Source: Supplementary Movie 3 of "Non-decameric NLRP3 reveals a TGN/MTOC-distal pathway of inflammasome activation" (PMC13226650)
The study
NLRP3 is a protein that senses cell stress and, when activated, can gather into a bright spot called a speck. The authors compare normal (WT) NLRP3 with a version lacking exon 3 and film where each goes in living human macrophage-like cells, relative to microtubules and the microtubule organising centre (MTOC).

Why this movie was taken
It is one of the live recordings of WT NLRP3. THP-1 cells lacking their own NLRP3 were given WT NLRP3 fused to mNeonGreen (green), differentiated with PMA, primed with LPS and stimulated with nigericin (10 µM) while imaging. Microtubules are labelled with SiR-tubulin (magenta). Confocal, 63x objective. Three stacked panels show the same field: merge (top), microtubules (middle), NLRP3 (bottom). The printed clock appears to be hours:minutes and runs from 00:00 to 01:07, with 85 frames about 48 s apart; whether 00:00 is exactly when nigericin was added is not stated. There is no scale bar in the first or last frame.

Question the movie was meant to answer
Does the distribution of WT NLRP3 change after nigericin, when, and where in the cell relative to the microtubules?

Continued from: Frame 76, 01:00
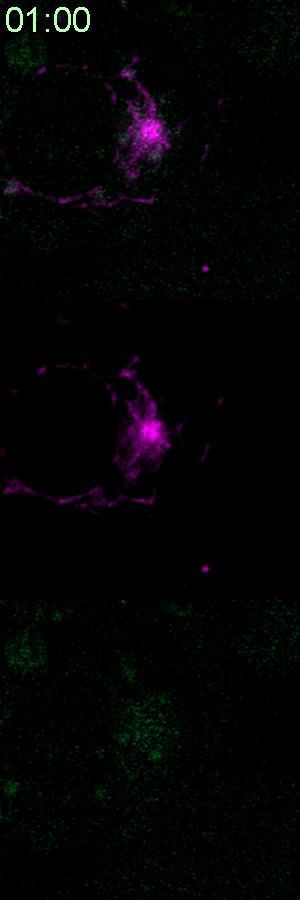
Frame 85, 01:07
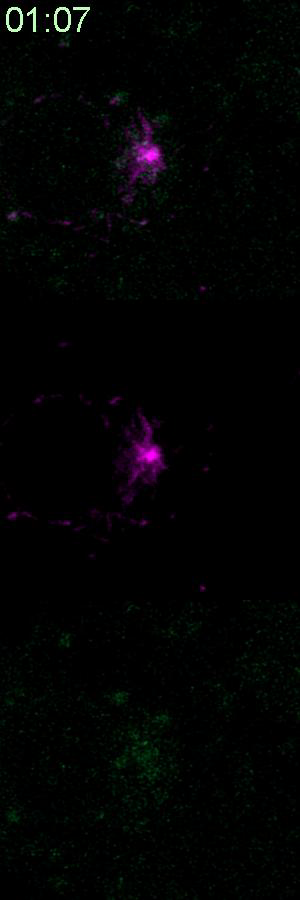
The upper cell's microtubules are still being lost, from the periphery inward. The nuclear cage, already broken in places, falls to short fragments, losing more than half of its remaining signal since 01:00, while the aster shrinks to a bright MTOC with a few stubby spokes that dims only by about a sixth. The core persists as distal strands fade, so uniform bleaching alone explains this poorly. Depolymerisation in a dying, leaky cell is plausible, perhaps through calcium entry, although a slow focus change could contribute. The nuclear outline keeps its size.

WT NLRP3 stays as a weak, grainy cloud around the MTOC and does not condense into a speck there. Its survival after the cytoplasmic haze disappeared suggests a retained fraction, probably on Golgi-like membranes. Small NLRP3 spots beside tubulin clumps on the cage may be similar remnants.

The speck across the nucleus keeps its position relative to the hub as a pale disc until about 01:02, then fades out by 01:03 to 01:04 although its site stays in view. The disc had already broadened and paled, as an object leaving the plane does, so loss of focus is likelier than disassembly. It never moved to the MTOC.

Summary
NLRP3 senses disturbed ion balance and membrane stress. Once active, it can recruit ASC into a speck that drives pyroptosis. At 00:00, both macrophage-like cells hold WT NLRP3 in patches around the MTOC, probably on Golgi membranes, plus a cytoplasmic pool. The lower cell's perinuclear ring breaks into patches at 00:01 to 00:02 and closes again by 00:04. By 00:08 the upper cell's perinuclear grains have faded together with the MTOC's tubulin signal, while its cytoplasmic haze stays level, so that region probably left the section. The lower cell's hub leaves view after about 00:17. At 00:39 it reappears with one bright NLRP3 spot on the hub. Over the next three minutes that cell's haze falls to less than half and spreads outward, while the upper cell's barely changes. From 00:50 the upper cell's nucleus becomes round, its haze sinks almost to background by 00:56, and a brilliant speck appears across the nuclear edge from the MTOC (smudge 00:51, disc 00:52, compact 00:53). It leaves focus by about 01:03. By 01:07 the microtubules are fragmentary, leaving the MTOC and a weak NLRP3 cloud, plausibly a pyroptotic cell.

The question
Yes: WT NLRP3 moves from a perinuclear and cytoplasmic distribution into a single speck, at different times and places in two cells. The clearest event is in the upper cell, where a speck assembles within a minute or two at about 00:51 to 00:53, nearly one nuclear diameter from the MTOC and outside the microtubule cage. It keeps its position relative to the hub and never joins it, so WT NLRP3 can form a speck independently of the MTOC. Its alternation between point and disc with similar total signal fits one stable object crossing focus. In the lower cell, the spot at 00:39 sits on the hub and is seen again at 00:42, and at 00:43 as a blurred patch with no hub resolved beneath it; its assembly was not seen and falls between about 00:18 and 00:39. Unknown nigericin timing, drift, focus changes and only two followed cells limit the answer.

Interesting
First, NLRP3 remains as a cloud around the upper cell's MTOC after the haze disappears (00:56 to 01:07). A membrane-bound fraction, probably the same pool seen there at 00:00, might resist both recruitment into the distant speck and loss from a leaky cell. Moderate to low confidence, because thicker cytoplasm could contribute. Golgi and PI4P markers, a membrane-impermeant dye and z-stacks would test it.

Second, microtubules disappear from the periphery while the MTOC core survives (00:52 to 01:07), even though SiR-tubulin, a taxane-based probe, can stabilise them. Calcium entry during lysis could depolymerise them. In other work nigericin-driven pyroptosis also strips centrosomal proteins (PMC11310477), so the surviving hub may not be an intact centrosome. Moderate to low confidence, since focus and bleaching may contribute. Calcium imaging, gasdermin D-deficient cells, a centrosome marker and a second tubulin label would help.

Third, the lower cell's NLRP3 ring borders a round, microtubule-bounded void (00:08 to 00:14), with a bright arc at about 00:09 to 00:11. NLRP3 may coat a swollen endosome, vacuole or Golgi-derived vesicle, since nigericin can produce giant perinuclear vesicles (PMC9402428), or nearby Golgi may simply be pressed against it. Low confidence. Endosomal and Golgi markers with untreated controls would distinguish these.

